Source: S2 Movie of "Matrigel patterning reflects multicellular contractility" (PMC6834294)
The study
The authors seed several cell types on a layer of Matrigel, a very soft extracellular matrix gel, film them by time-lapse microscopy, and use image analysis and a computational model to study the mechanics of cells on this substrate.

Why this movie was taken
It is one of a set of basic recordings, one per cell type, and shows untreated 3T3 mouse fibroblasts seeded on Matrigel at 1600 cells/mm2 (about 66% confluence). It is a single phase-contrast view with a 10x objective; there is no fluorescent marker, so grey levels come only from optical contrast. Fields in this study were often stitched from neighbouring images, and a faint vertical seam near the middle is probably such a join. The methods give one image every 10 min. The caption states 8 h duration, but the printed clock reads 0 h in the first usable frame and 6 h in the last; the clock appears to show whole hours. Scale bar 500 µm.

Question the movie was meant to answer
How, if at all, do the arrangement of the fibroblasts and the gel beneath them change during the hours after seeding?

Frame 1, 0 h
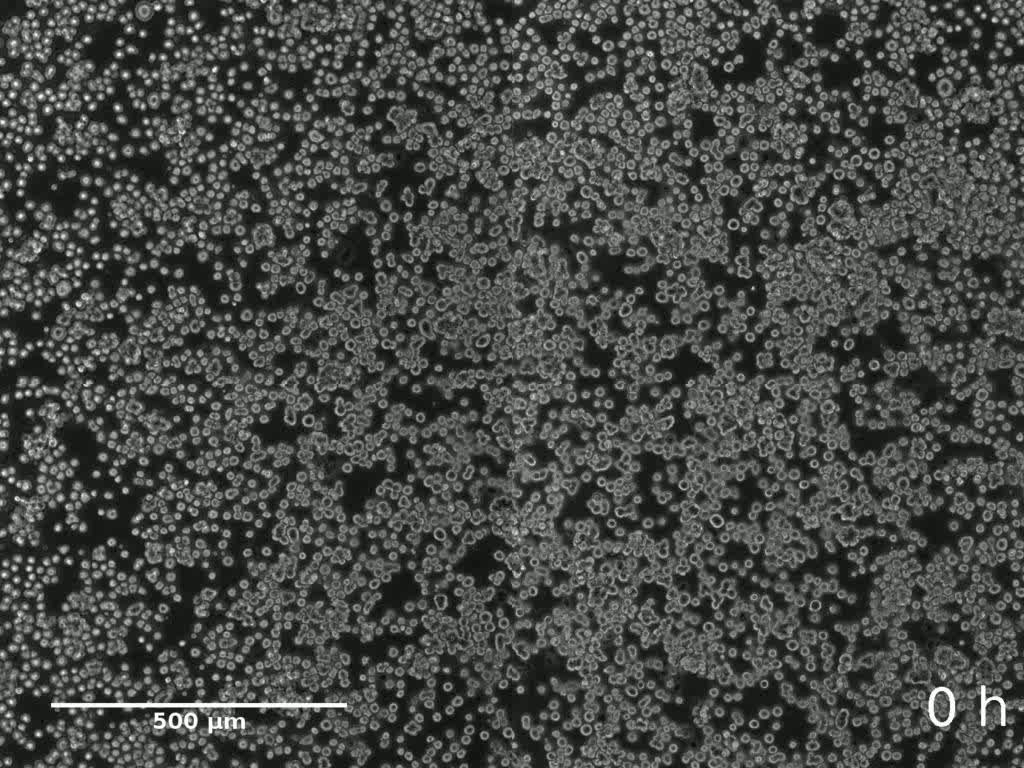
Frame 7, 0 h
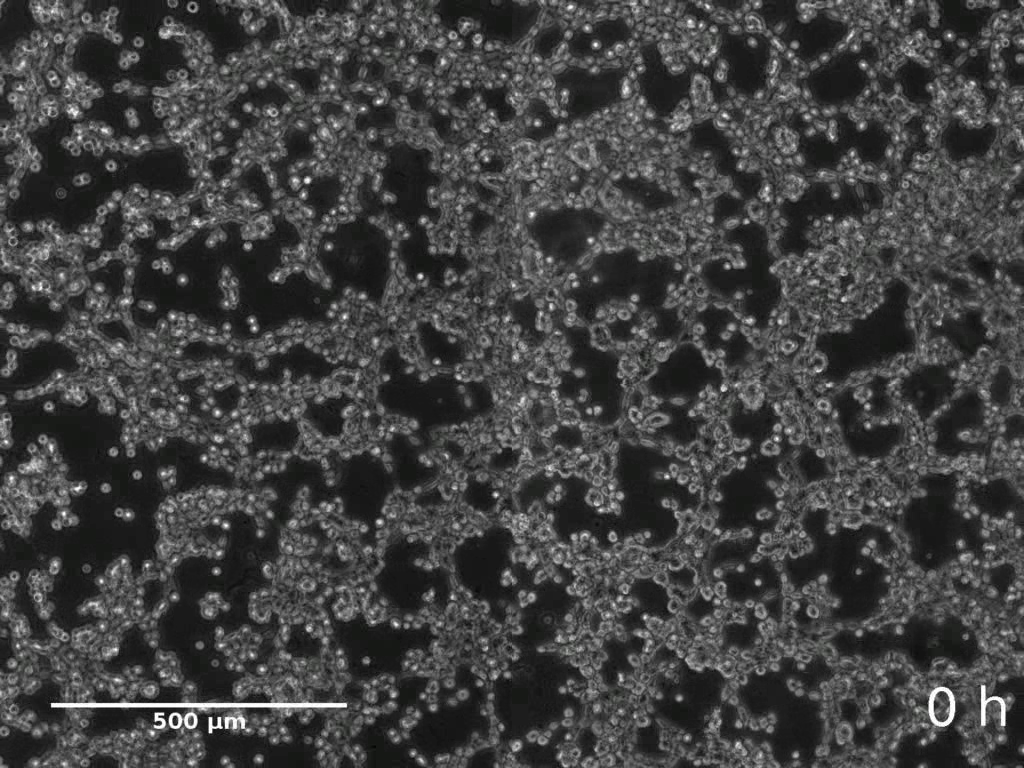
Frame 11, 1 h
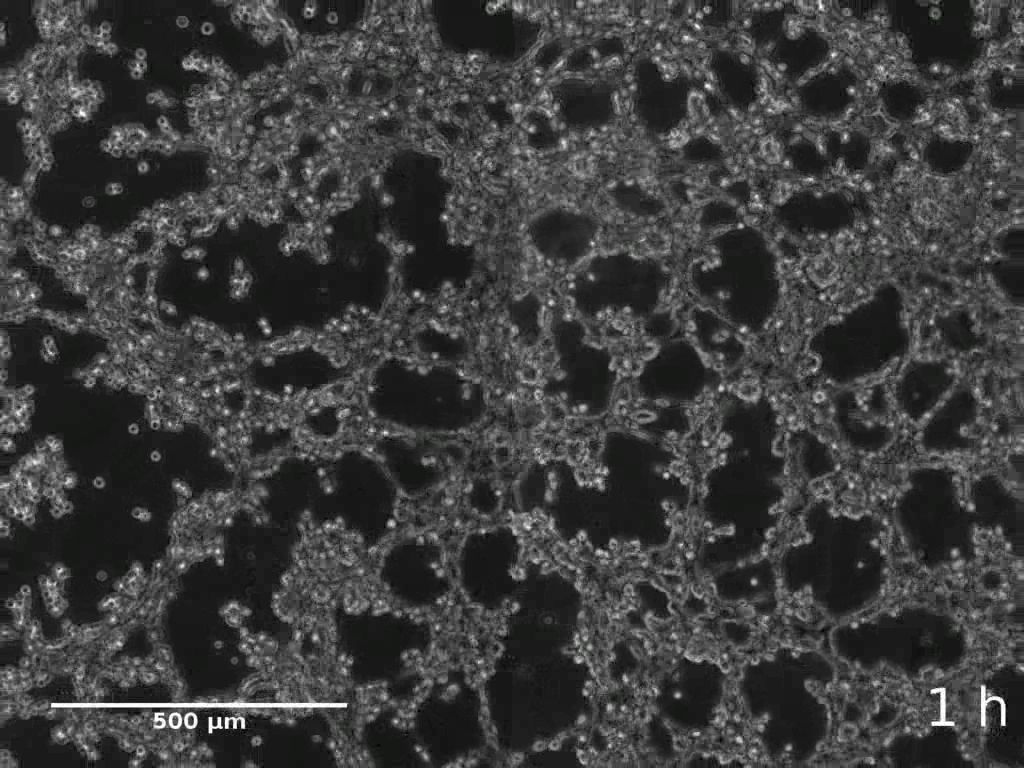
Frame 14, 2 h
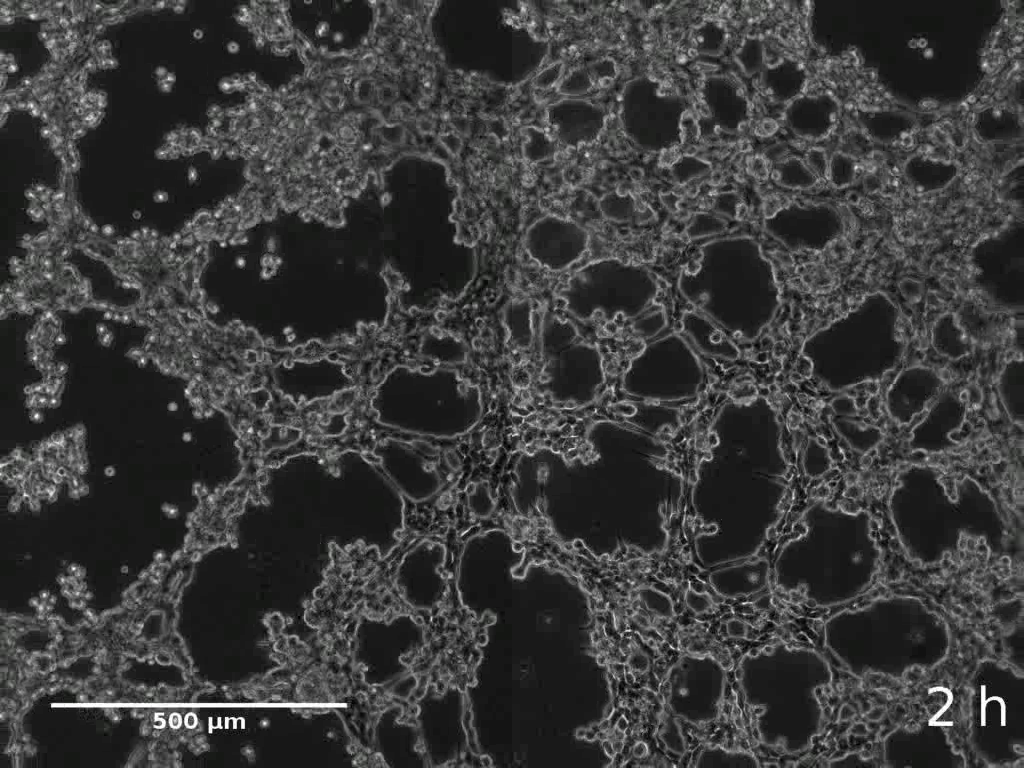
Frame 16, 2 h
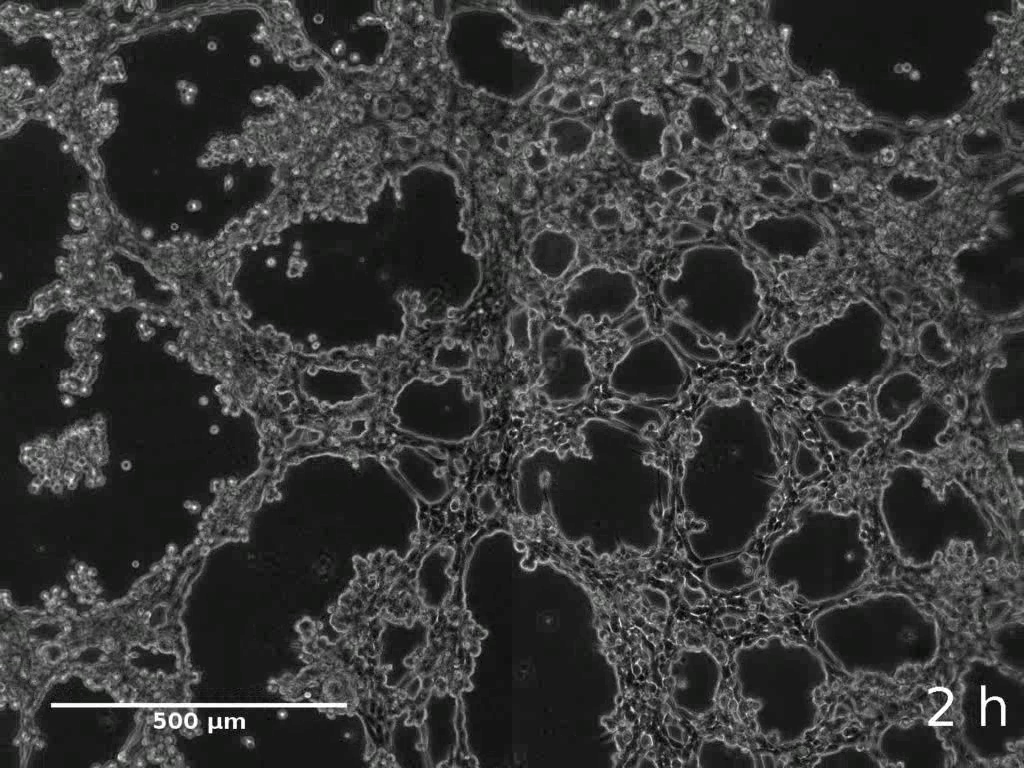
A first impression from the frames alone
Local clumping seems to begin before the gel starts to flow. In frames 3 to 5 cells already draw into clumps and short chains, yet the faint ring in the left gap barely moves. Large parallel displacement of unattached objects appears only from about frame 7. This suggests two stages: short-range cell-to-cell gathering on a nearly still gel, then collective transport once clumps connect into a network. Onset of gel flow could therefore depend on connectivity as well as on time for adhesion. The order is seen locally; the connectivity threshold is a guess.

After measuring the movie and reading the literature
No clear still-gel stage before flow
In one film of mouse fibroblasts on soft gel, local gathering comes before large-scale flow, but lone cells on bare gel already tend to shift with nearby cells before that flow, so the film does not show that the gel was still while clumps formed.

The question is whether fibroblasts first gather on a still gel and only later set it flowing. If so, cells stranded on bare gel should stay put while nearby clumps tighten. No beads mark the gel, so lone cells are the only tracers, and the gel's own motion is inferred.

Two parts of the first reader's account hold. Clumps and chains form during frames 3-6, and covered area falls from 0.65 to about 0.60. Motion later becomes longer-ranged: correlation of velocity at about 190-240 µm is 0.13-0.17 from 2→3 to 6→7, then 0.40 at 7→8. With separate tile motion removed the jump is clear in two of four quadrants, both in the upper half.

The still gel is not shown. The faint ring offered as evidence is also nearly still in frames 6-11, when cells plainly flow, and compression can freeze such detail. Lone cells move as fast as clumped cells. From 3→4 to 6→7 they also share direction with surrounding cells: in 29-37 single cells per interval r is 0.48-0.64, above chance in four of four intervals, and a centroid method with wider gaps gives 0.35-0.60 in 32-38 cells, again four of four.

That evidence has limits. Some shared motion (r 0.26-0.42) appears at 1→2, before visible clumping, from very early gel motion or residual drift. Only 6→7 stands well above that baseline in all three tests; 4→5 and 5→6 do so in two of three. At 2→3 the better-separated cells show nothing above chance, and steps spanning 1→4 are weak. A short initial lag is therefore not excluded, but a still gel lasting to frame 7 is unlikely.

The simplest account, about 60% likely, is one contractile process that strengthens and widens. Speed rises gradually, though two double-sized steps suggest uneven frame intervals. Unseen protrusions or crawling could contribute.

Connectivity gating is untested. Whether the cell layer is connected depends on the brightness threshold. The A431 movie looks networked from its first frame yet shows almost no long-range correlation. None of five other movies could test the order of events.

The source paper already reports cell-gel co-movement, a lag consistent with a yield stress, and isolated clusters below a percolation threshold (Fig 1). A bead study on Matrigel found matrix recruitment concurrent with network assembly (PMC6327038). What remains is a regional widening of motion in one movie, ordinary in this setting.

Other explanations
1. Clumping on a nearly still gel, then flow, with any trigger (about 15%; gated by connectivity, about 7%). For: range jumps at 7→8; weak shared motion over 2→3 and 1→4. Against: shared motion at 4→5 to 6→7; jump clear in only 2 of 4 quadrants; the cited ring is also still during later flow. Connectivity is unresolved: largest cluster holds 85-95% of covered area in frames 1-3 at a low threshold, 21-23% and not spanning at a higher one, where it shrinks with time. S3 looks connected but lacks long-range correlation.

2. Direct pulling through protrusions invisible at 10x, or active crawling, before gel strain (about 15%). For: much unexplained lone-cell motion. Against: lone cells look round and do not on average approach neighbours more than the local flow does (-0.20 to 0.03 px, 2→3 to 6→7; 0.26 px at 1→2).

3. Residual tile drift or uneven imaging motion causes the early shared motion (about 10%). For: r above chance at 1→2. Against: motion at 4→5 to 6→7 is 2-3 px, against under 1 px at 1→2, and tile medians were removed.

Versions of the best explanation, not separable here: adhesion or contractility matures smoothly (gradual speed rise), or the source's yield-stress effect in which large holes grow faster (range grows first in the upper half; not measured per hole).

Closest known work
Nearest: PMC6327038 (opened). Endothelial cells on Matrigel with embedded beads imaged from seeding; matrix recruitment is concurrent with network assembly. Same idea, with direct beads; differs in cell type and gives no connectivity threshold in the passages read. Left as new here: only the regional widening of 3T3 motion at 7→8, in one movie.

PMC6834294 (source, opened): same movie; co-movement, lag and percolation mentioned; onset order not measured.

PMC4133044 (opened): model in which matrix strain coordinates neighbouring endothelial cells and networks.

PMC154468 (not available): cited with a percolation paper; a lead only.

PMC12524158 (title and abstract only): fibroblasts forming cord-like networks on Matrigel.

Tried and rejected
- Faint ring as gel marker: nearly still in frames 6-11 during flow; an 18 px template was dragged by neighbouring cells.
- Connectivity by thresholding: answer depends on threshold because of phase halos.
- First texture-based coverage mask: failed, coverage about 1.0.
- Chain tracking of the second ring: lost; judged by eye.
- Lone-cell test in S1, S3 and early S4: too few cells.
- S6 as negative control: disturbed by stage shifts.
- Claim that clumping and gel motion start together within one frame: dropped, because frames 1-4 give weak or baseline-level shared motion.

